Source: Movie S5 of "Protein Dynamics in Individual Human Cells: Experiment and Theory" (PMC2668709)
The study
The authors film clones of the human lung cancer line H1299 (non-small cell), each with one protein tagged at its own chromosomal locus, and measure how the amount of that protein changes over time in single cells. They compare the measurements with models of transcription and translation.

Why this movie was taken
It shows the clone in which YB1 (Y-box binding protein-1, a regulator of transcription and translation) carries yellow fluorescent protein as an extra internal exon, on one allele. No drug treatment is mentioned. Single panel, yellow fluorescence shown in grey: brighter means more tagged YB1. The cells' second, red tag, used for outlining them, is not shown. Wide-field microscope, 20× magnification; no scale bar or clock. The caption gives one frame per 20 min and 46 h in total, but the file has 324 frames, more than this would need, so the real time per frame is uncertain.

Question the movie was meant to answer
Where in the cell is tagged YB1, and does its level or location change over time and around cell division?

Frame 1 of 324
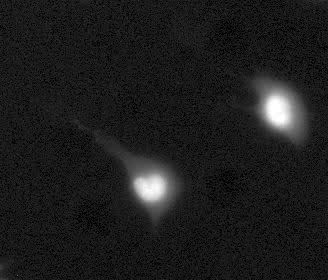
These are two H1299 lung cancer cells making YB1 from its own chromosomal locus, with one allele carrying YFP as an extra exon, so the signal follows that allele's protein under native control. YB1 binds DNA and RNA: in the nucleus it influences transcription and splicing, and in the cytoplasm it packages mRNA and tunes its translation. In other cells it is largely cytoplasmic, with nuclear entry reported at G1/S, at G2/M and under stress (PMC8745666), so its cycle timing is not settled. The amount in each cell reflects synthesis against degradation and dilution by growth and division, which the movie can follow through time.

At the start, both cells concentrate tagged YB1 in the nucleus, with a dimmer pool filling the cytoplasm out into one cell's long, thin process. The sharp nuclear boundary shows that both are in interphase, with envelopes intact; their stage within interphase cannot be read. The long-tailed cell's nucleus is indented, and its spread, polarised shape fits an adherent, probably motile cell. The nuclear bias probably reflects import and retention on nucleic acids, though the inserted YFP could alter localisation, and wide-field imaging exaggerates it where the nucleus is thick. The other nucleus looks brighter, consistent with cell-to-cell variation in YB1, but near-saturation prevents a reliable comparison.

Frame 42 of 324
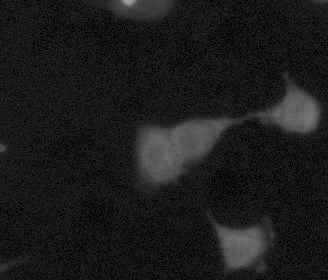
Both cells have divided, and their daughters hold tagged YB1 throughout the cell instead of concentrating it in the nucleus. Both mothers kept the strong nuclear pool until YB1 suddenly filled the rounded cell, two to three frames before each split. The upper cell divided first, at about frame 28, and the lower followed about four frames later, the daughters blebbing as they spread. Nuclear envelope breakdown probably released YB1, and the new nuclei have not yet reconcentrated it. The transmitted-light movie of the same field shows nuclei with dark nucleoli in these daughters by now, so rebuilding a nucleus is not enough to bring YB1 back. A dim patch in some daughters lies over granular cytoplasm rather than clearly over the nucleus, so exclusion from the nucleus is not shown.

The brightest signal fell by about half as the daughters flattened, yet the signal summed over both families stayed near the mothers' level. Sharing, redistribution and thinner cells therefore explain the fading, with no sign of large-scale degradation. A neighbour at the edge still has a bright, nucleus-like spot, arguing against simple field-wide dimming. The mothers' earlier nuclear YB1 now looks like a late-cycle state, probably S/G2, in line with entry at G1/S or G2/M reported in other cells (PMC8745666).

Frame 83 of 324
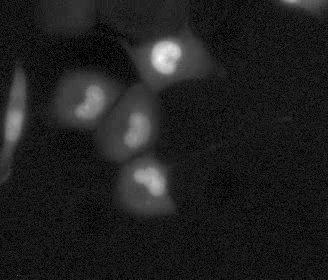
The three daughters still in view have moved tagged YB1 back into their nuclei; the fourth crawled out of the field. YB1 stayed spread through each cell for many frames after division. Faint nuclear enrichment then appeared, first in the long-tailed daughter, and soon all three had sharply outlined, indented nuclei. Their cytoplasm dimmed as the nuclei brightened, so relocation of existing protein probably explains much of the change, with new synthesis possibly adding to it.

Nuclear import generally resumes soon after the envelope re-forms, so this long delay suggests a regulated switch: release from cytoplasmic mRNA or anchors, modification of YB1, or stronger nuclear retention. It could match the G1/S entry reported elsewhere, but no marker here shows S phase. Nuclear YB1 therefore begins earlier than the S/G2 window I suggested, and does not by itself place the mothers there.

The neighbour that migrated in has a much brighter nucleus, perhaps because it is further through its cycle or simply expresses more YB1.

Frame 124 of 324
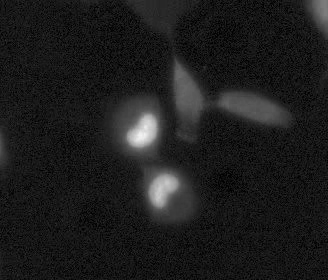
The bright-nucleus neighbour has divided, repeating the pattern of the first mothers: its YB1 stayed strongly nuclear until it rounded up, then filled both halves, and now spreads evenly through two elongated daughters with no visible nuclear enrichment. A thin strand between them is probably the last intercellular bridge. Its division supports the idea that it was further through its cycle. The sharp drop in brightness after cytokinesis probably reflects partitioning, nuclear release and flattening; degradation cannot be excluded.

Meanwhile the two earlier daughters still in view keep building nuclear YB1. Their nuclei brighten gradually to near the level the neighbour showed before mitosis, without shrinking obviously. Their cytoplasm was already dim, so relocation alone seems less likely to explain this late rise than continued synthesis with import and retention, although some rounding may add brightness. Nuclear YB1 therefore appears to accumulate through interphase rather than simply switch on, while neighbouring cells at different stages argue for a cell-by-cell cycle.

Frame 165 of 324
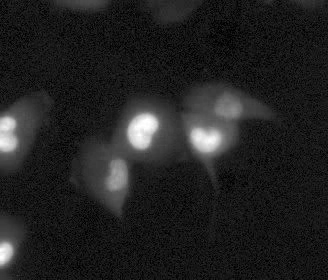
The neighbour's two daughters now move tagged YB1 back into their nuclei, so the delayed return seen in the first family repeats in a second. They first crawled apart, stretching the strand between them until it disappeared, probably as the bridge was cut, while YB1 stayed spread through both cells. Only later did a faint nucleus appear in one, and soon both had distinct nuclei. The sisters switched at about the same time although apart and beside different neighbours, which suggests timing set inside each cell and shared through their common birth. Import and retention of existing YB1 could account for much of this, although the cytoplasm had already dimmed as the cells spread.

The two older cells, one now trailing a long tail, remain undivided and strongly nuclear. Their nuclei look brighter still, consistent with continued accumulation, though thickness and near-saturation limit the comparison. Their contact with newly enriching cells argues against a shared external signal setting nuclear YB1 levels.

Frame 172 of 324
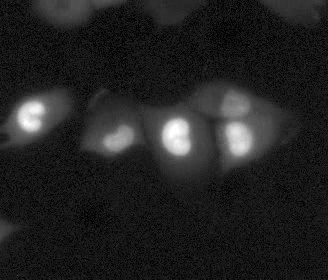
The cells keep YB1 in their nuclei while they crawl and change shape, so over this short interval its location depends little on cell form. No cell divides, and the two younger sisters' nuclei stay distinct but clearly dimmer than those of the older cells, as expected if accumulation is slow.

The long-tailed cell shows this best. Its tail thins until too little YB1 remains in it to show, while its body spreads a broad sheet to one side. The transmitted-light movie still shows the tail as a fine fibre running to its old anchor point, so cytoplasm has drained out of it while its tip stays attached. Its nucleus turns from a compact heart shape into a broader oval and looks slightly dimmer. The nuclear area grows while the summed nuclear signal does not fall, so flattening explains the dimming and YB1 is not being lost or exported.

One younger sister draws in its pointed end, turns its nucleus and extends a thin, ruffle-like edge on the other side. An older-looking neighbour enters with a bright, deeply cleft nucleus. Such clefts also persist in other interphase cells here, so they do not signal imminent division.

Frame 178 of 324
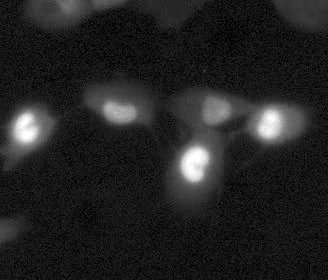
The cells draw apart while keeping tagged YB1 in their nuclei, so reducing their broad contacts to strands does not visibly change where the protein sits. The central older cell crawls out of the cluster, opening a gap. The formerly long-tailed cell draws in its broad sheet and moves the other way, leaving thin strands, probably retraction fibres where adhesions release last. In transmitted light several such strands still link the central cell and its neighbours, so they are not fully separated. The cleft-nucleus neighbour reaches the nearest younger sister, then its contact thins to a thread as its body contracts.

As the formerly long-tailed cell compacts, its nucleus narrows and brightens again, and its cytoplasm brightens too. This quick reversal supports thickness, rather than YB1 gain or loss, as the cause of its recent fluctuations. The rounding could precede mitosis, but its nucleus is still sharply bounded, so the envelope is probably intact.

Both younger sisters stay clearly dimmer. In a cell at the field's edge, a brighter, nucleus-like patch emerges. Its nucleus and nucleoli come into view in transmitted light at the same time, so the cell is moving in with YB1 already nuclear.

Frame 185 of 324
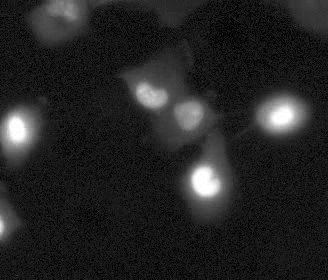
The formerly long-tailed cell is rounding up, probably preparing to divide. It loses its remaining flat edges and becomes a compact oval, held to its surroundings by thin retraction fibres. Mitotic cells commonly round this way, as they release adhesions and raise cortical tension. Its cytoplasm brightens and its nuclear edge blurs, but YB1 keeps a bright core, so complete envelope breakdown is not evident. Thickness and out-of-focus light could cause the blur, and a short-lived contraction remains possible.

The cleft-nucleus cell also compacts, and its cleft is no longer visible. The central older cell stays spread with a sharp, notched nucleus, so the older cells are not changing in step.

Meanwhile the younger sisters crawl back together and their thin sheets meet, yet each nucleus stays clearly dimmer than the older cells' nuclei. Renewed contact therefore brings no visible shift in YB1. At the upper edge, the nucleus-like patch shows more fully as its cell moves in, so movement explains at least part of its earlier emergence.

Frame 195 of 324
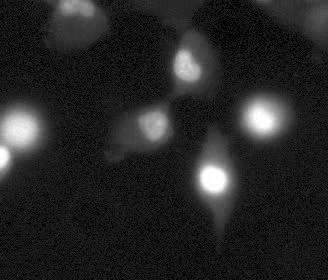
The cleft-nucleus cell enters mitosis and releases its nuclear YB1 into the whole cell. Its lobed nucleus briefly reappears inside a brightening, compacting body. Within a frame or two its boundary vanishes and YB1 fills the cell almost evenly, which then becomes round. The peak dims as the rest brightens, which fits spreading of existing protein after nuclear envelope breakdown better than sudden destruction. This supports the earlier view that YB1 stays nuclear until mitosis.

The formerly long-tailed cell started rounding sooner but keeps a bright, off-centre core. Its retraction fibres no longer carry enough YB1 to show, although transmitted light shows them still holding it. Its envelope has probably not fully broken down, so rounding alone does not time YB1's release. The central older cell draws into a spindle shape and its nucleus loses its notch while staying sharply bounded, so it is still in interphase or at latest early prophase.

The younger sisters separate, leaving a thin contact. Both stay nuclear and dimmer than the older cells, although one is now clearly brighter, so their accumulation or thickness need not match.

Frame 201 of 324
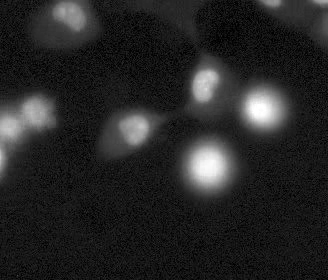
The central older cell now enters mitosis. It draws in both pointed ends, its bright nucleus blurs and broadens, and within about one frame YB1 fills the cell almost evenly before the cell becomes fully round. As in the cleft-nucleus cell, the peak dims while the rest brightens, so envelope breakdown probably released existing protein. Its sharp nucleus a few frames earlier therefore belonged to late G2 or early prophase.

The cleft-nucleus cell divides. It splits into two lobes that bleb vigorously, probably from cortical contractions around cytokinesis, then settle into two compact daughters. YB1 appears diffuse and dimmer in both, as partitioning and dilution through the cytoplasm would give.

The formerly long-tailed cell rounded first but still keeps a bright core, and both others have overtaken it. This weakens my reading that it was about to divide: it may be delayed, or loosely attached and out of focus. The younger sisters remain nuclear, spread and linked by a thin contact.

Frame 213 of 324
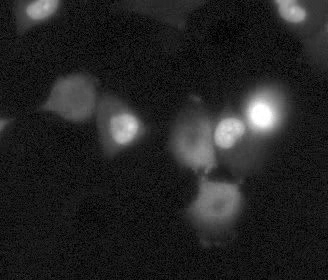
The central older cell completes division, and its daughters start G1 with tagged YB1 spread through the cell. The rounded cell splits about four frames after YB1's release, blebs, then spreads over several more frames, mostly on the sides away from the division plane. YB1 stays brightest where the daughters remain thick near their junction and fades as they flatten, so thinning, along with partitioning, explains much of the loss. Each daughter finally shows a dimmer patch. In transmitted light it lies over granule-rich cytoplasm and not over the nucleus, so it is not evidence that the new nucleus excludes YB1. The granules may leave less room for cytosolic YB1, or a centrosome or Golgi may sit there.

The cleft-nucleus cell's daughters also flatten with diffuse YB1, crawling apart on a stretched thread. The younger sisters' contact thins from view but both stay sharply nuclear, even beside newborn daughters, so nuclear retention appears cell-autonomous.

The formerly long-tailed cell stays rounded with an off-centre bright core while its neighbour divides. This makes delay or damage likelier than ordinary mitosis, though neither is shown.

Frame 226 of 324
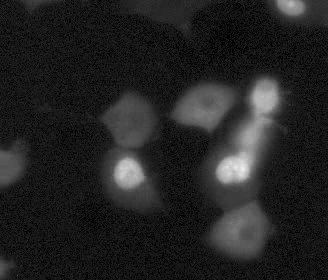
The formerly long-tailed cell finally completes mitosis, so its long rounded state was a delay and not lethal damage. Its bright core broadens, then within about two frames YB1 fills the round cell, as expected when the nuclear envelope breaks down. It stays round for several frames, then splits into two lobes that dim as they elongate. Release came about six frames before division, against about four in the central cell, so most of the delay came before YB1 release, perhaps in late G2 or prophase; no marker shows why. The central cell is its sister, born in the same division at about frame 28, so the two finished their cycles about 20 frames apart. One daughter stretches against a younger sister, whose nucleus may look brighter partly from overlapping light.

The central older cell's daughters crawl apart, and the thread between them stretches and disappears, probably a severed bridge or a broken retraction fibre. Their nuclei, with nucleoli visible in transmitted light, are not yet brighter than the cytoplasm, so YB1 stays diffuse although nuclei have re-formed. The cleft-nucleus cell's visible daughter also remains without nuclear enrichment, while both undivided younger sisters stay strongly nuclear.

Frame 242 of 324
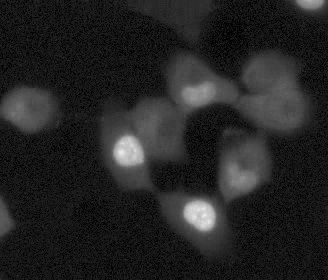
Two recently born daughters, the central older cell's pair, are bringing tagged YB1 back into their nuclei a few frames apart, roughly 30 frames after their division. In the one touching the last-divided pair, a faint crescent sharpens into a bright, kidney-shaped body. In the other, beside a younger sister, a similar crescent appears only toward the end. In transmitted light each crescent coincides with a nucleus whose nucleoli were already visible, so existing nuclei are filling. Each curves around the dim patch of granule-rich cytoplasm, which persists and may hold the Golgi or centrosome.

The other recent daughters stay diffuse or nearly so. The formerly long-tailed cell's daughters first draw back into bright spheres, then spread and fade, as thinning would produce.

The younger sister freed from their overlap keeps a bright nucleus, so overlapping light contributed little. Both younger sisters' nuclei are mottled. Their bright spots match the nucleoli seen in transmitted light, so tagged YB1 is probably somewhat enriched in nucleoli, although greater optical thickness there could add to it.

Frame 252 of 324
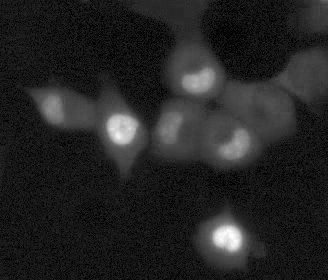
Two more recently born daughters are moving tagged YB1 back into their nuclei, soon after the first two did so. In the cell beside the upper younger sister, a faint patch sharpens into an elongated nucleus. In the outlying cell, a similar patch appears as the compact body stretches and its remaining cytoplasm dims. Thinning alone should dim everything, so this rise against a falling cytoplasm supports relocation of existing YB1, probably by import and retention. The two earlier daughters' kidney-shaped nuclei also gain contrast.

A thread seen in transmitted light shortly before joins these two cells, so they are probably the cleft-nucleus cell's pair. They were born about six frames before the central cell's daughters yet switch later, after roughly 45 frames against about 30. Sisters therefore match more closely than families do, and the delay is not one fixed interval. The last-divided pair separates but stays diffuse, even where one daughter touches newly enriched cells, which argues against a signal passed by contact.

The younger sisters lose the thread between them. The lower one draws in its extensions as its nucleus becomes more compact and brighter. It may be approaching mitosis, but thickness could explain the brightening, and its sharp nuclear edge suggests an intact envelope.

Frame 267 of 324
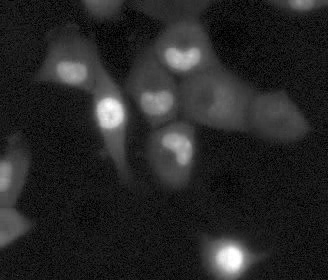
The last-divided daughters now start moving YB1 into their nuclei. In one, a broad patch brightens beside its dim perinuclear area; in its sister the nucleus only just begins to stand out. Both patches lie over nuclei whose nucleoli are seen in transmitted light, so thickness alone is unlikely to explain them. This comes about 43 frames after their division, close to the cleft-nucleus pair's delay but longer than the central pair's, so sisters keep similar time while families differ.

The four cells that switched earlier keep sharp nuclei. The two that switched most recently gain contrast gradually, as continued import and retention would produce. Some nuclei turn as their cells move, and in the clustered cells the indentation keeps facing the dim, granule-rich patch, consistent with a centrosome or Golgi region sitting in it.

The lower younger sister rounds further, leaving a thin process. Its nucleus nears saturation and its edge blurs, but YB1 remains concentrated there, so full envelope breakdown is not evident. Its sister elongates instead, its nucleus staying bright and sharply bounded, so the two are not rounding in step.

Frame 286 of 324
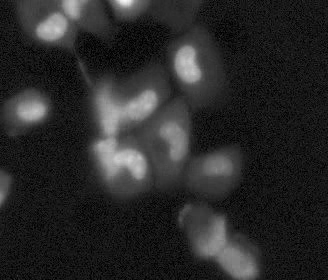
Both younger sisters divide within a few frames of each other, though they had long been separated and had different neighbours. The lower one rounded much earlier, but rounding did not set when it released YB1. In each, YB1 stays concentrated in the nucleus, then abruptly fills the round cell, as envelope breakdown would allow. The lower sister splits first, at about frame 279, and the upper at about 283, and their daughters dim as they bleb or stretch out. In the lower pair the summed signal returns to near the mother's level while the brightest signal falls by nearly half, so spreading explains the dimming better than loss of protein. These sisters were born at about frame 110, so their cycles lasted about 169 and 173 frames, or roughly 24 h if the file spans 46 h. Shared birth may keep them aligned, but only loosely as a rule: the central and formerly long-tailed sisters divided about 20 frames apart.

Both last-divided daughters now bring YB1 clearly into their nuclei. The first one's patch sharpens into a kidney shape, and its sister follows a few frames later. The newborn daughters show no clear nuclear enrichment, even beside strongly nuclear cells.

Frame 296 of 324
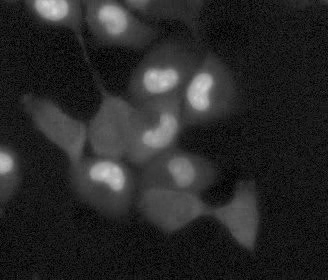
The four newborn daughters spread into early G1 with tagged YB1 still diffuse, and none reimports it detectably, although nuclei with nucleoli are already visible in transmitted light. Their brightness falls fastest in the first few frames as blebbing settles, then more slowly as they flatten. That timing fits cell thinning, though some degradation remains possible. In the lower pair, the daughters crawl apart and draw the junction between them into a narrow neck, probably the intercellular bridge, which persists. One daughter of the upper pair stretches into a spindle while its sister becomes broad and polygonal, yet both stay diffuse, so shape does not set YB1's location. At about 13 to 17 frames after division, they are well short of the 30 to 45 frames that earlier pairs took.

The preceding family's two daughters keep their nuclear YB1, and the later one's nucleus becomes more sharply outlined. The kidney-shaped nucleus turns and its dim patch stays in the indentation, again consistent with a centrosome or Golgi region. Direct contact with these nuclear-enriched cells still does not trigger nuclear return in the newborns.

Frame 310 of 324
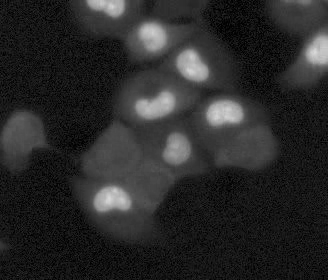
The four newborns stay in the diffuse phase, now about 27 to 31 frames after division, near the short end of the delays seen in earlier pairs. Their nuclei are plain in transmitted light but hold little more YB1 than the cytoplasm, so the switch has not yet clearly begun. The lower pair moves apart: one daughter crawls up to a kidney-nucleus cell, drawing the neck into a thread too poor in YB1 to see. Transmitted light shows that thread still joining them, so their bridge is probably not yet cut. The upper pair pulls apart too, a faint thread trailing between them. In both pairs the flatter sister looks dimmer than the more compact one, which supports thinning as a main cause of the early fading, since sisters probably inherit similar amounts of YB1.

The preceding family's two cells gain nuclear contrast, and in the kidney-shaped one the cytoplasm dims, as expected if existing YB1 continues moving into the nucleus. Two older nuclei turn while keeping their bright YB1, one by about a quarter turn, so reorientation, probably driven by the cytoskeleton during migration, does not disturb retention.

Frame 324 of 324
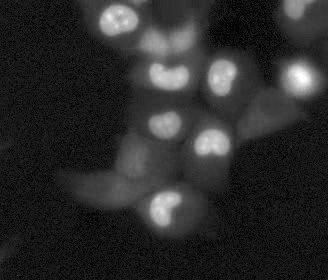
A cell at the cluster's upper edge goes through mitosis and repeats YB1's release. It rounds while its core stays bright. YB1 then fills the whole cell within about two frames, as envelope breakdown would allow, and a few frames later two blebbing daughters appear, dimmer and without clear nuclei. The cell entering beside a lower-pair newborn also rounds, but keeps its YB1 in a bright core to the end, so it has probably not broken down its envelope.

One upper-pair newborn crawls out of view. In its sister, a patch brightens over the nucleus seen in transmitted light, from about a tenth to about 40% above its surroundings. Its return has therefore probably begun, 32 to 41 frames after division, although the cell has also compacted. The lower pair shows only slight nuclear enrichment 45 frames after division, later than most earlier cells, so the delay varies between pairs.

The other interphase cells hold YB1 in their nuclei while crawling and turning. Across the movie, YB1's location changes with each cell's own division: nuclear through much of interphase, released in mitosis, diffuse in early G1, then nuclear again.

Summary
YB1 moves between nucleus and cytoplasm once per cell cycle in these H1299 cells. If 324 frames span 46 h, one frame is about 8.5 min; this scale is uncertain. Interphase cells hold tagged YB1 in sharply bounded nuclei (frame 1). At mitosis it fills the rounded cell within about one or two frames, probably because the nuclear envelope breaks down, and the cell splits two to six frames later. Daughters begin G1 with diffuse YB1 and fade as they spread. The summed signal hardly falls across division, so sharing and thinning explain this.

Nuclear YB1 returns only after a delay of about 28 to 45 frames (4 to 6 h), although the transmitted-light movie of the same field shows re-formed nuclei with nucleoli much sooner. Return took about 28–36 frames after the divisions at 28 and 32, about 40 after 110, about 30 after 203, and about 45 after 197 and 223. Sisters switched within a few frames of each other. Four followed cells, two pairs of sisters, took 169, 173, 175 and about 195 frames from birth to division, or 24–28 h on the 8.5 min scale; 20 min frames would give an implausible 56–65 h. Neighbours switch independently, so the trigger probably lies inside each cell, through regulated import, release from cytoplasmic mRNA or nuclear retention.

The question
The movie answers the location question clearly and the level question in part. Tagged YB1 is mainly nuclear with a dimmer cytoplasmic pool through much of interphase (frames 1, 172), fills the cell in mitosis (195–201), stays diffuse in early G1 (213, 310) and then returns to the nucleus (242–286). At 324 one of the last newborns has probably begun its return and the lower pair is only slightly enriched.

Level rises through interphase. In one followed daughter, born at 28, the summed signal grew from about 150,000 units at frames 50–60 to 270,000 at 140 and 350,000 at 190, more than doubling before it divided. At division the total is shared, with no sign of large-scale destruction. These totals come from 8-bit wide-field frames with some saturated pixels, so they are approximate, and synthesis and degradation cannot be separated. Without a cycle marker, S phase cannot be placed. Untagged YB1 may also behave differently.

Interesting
1. Nuclear return lags division by a similar interval in sisters but differs by up to about 15 frames between families, and contact with nuclear-enriched neighbours does not trigger it. This suggests an internal timer set partly by inheritance, perhaps tied to G1/S. Elsewhere nuclear entry is placed at G1/S or G2/M (PMC8745666), and in A549 cells in late G2/M (PMC7072210), later than a return 4 to 6 h after division would suggest. I am confident of the delay and unsure of the cause. Test it with a PCNA or FUCCI reporter, G1 arrest and photobleaching to measure import.

2. The long-tailed cell rounded by about frame 185 but released YB1 only at about 217, then divided at about 223, some 20 frames after its sister. Rounding and envelope breakdown may be separable, as in a late-G2 or prophase delay, although weak attachment could also explain the rounding. My confidence is moderate to low. Test it with lamin and cyclin B1 reporters and focal stacks.

3. Many nuclei are indented, and a YB1-poor patch sits in the hollow while the nucleus turns (frames 267, 296). In transmitted light it is granule-rich cytoplasm. A centrosome or Golgi may lie there and shape the nucleus. The association is clear, the identity a guess. Test it with centrosome and Golgi markers and microtubule depolymerisation.

4. Bright spots inside many YB1-filled nuclei match the nucleoli, so tagged YB1 may collect there modestly. Confidence is moderate, because thickness could contribute. Test it with a nucleolar marker and confocal sections.

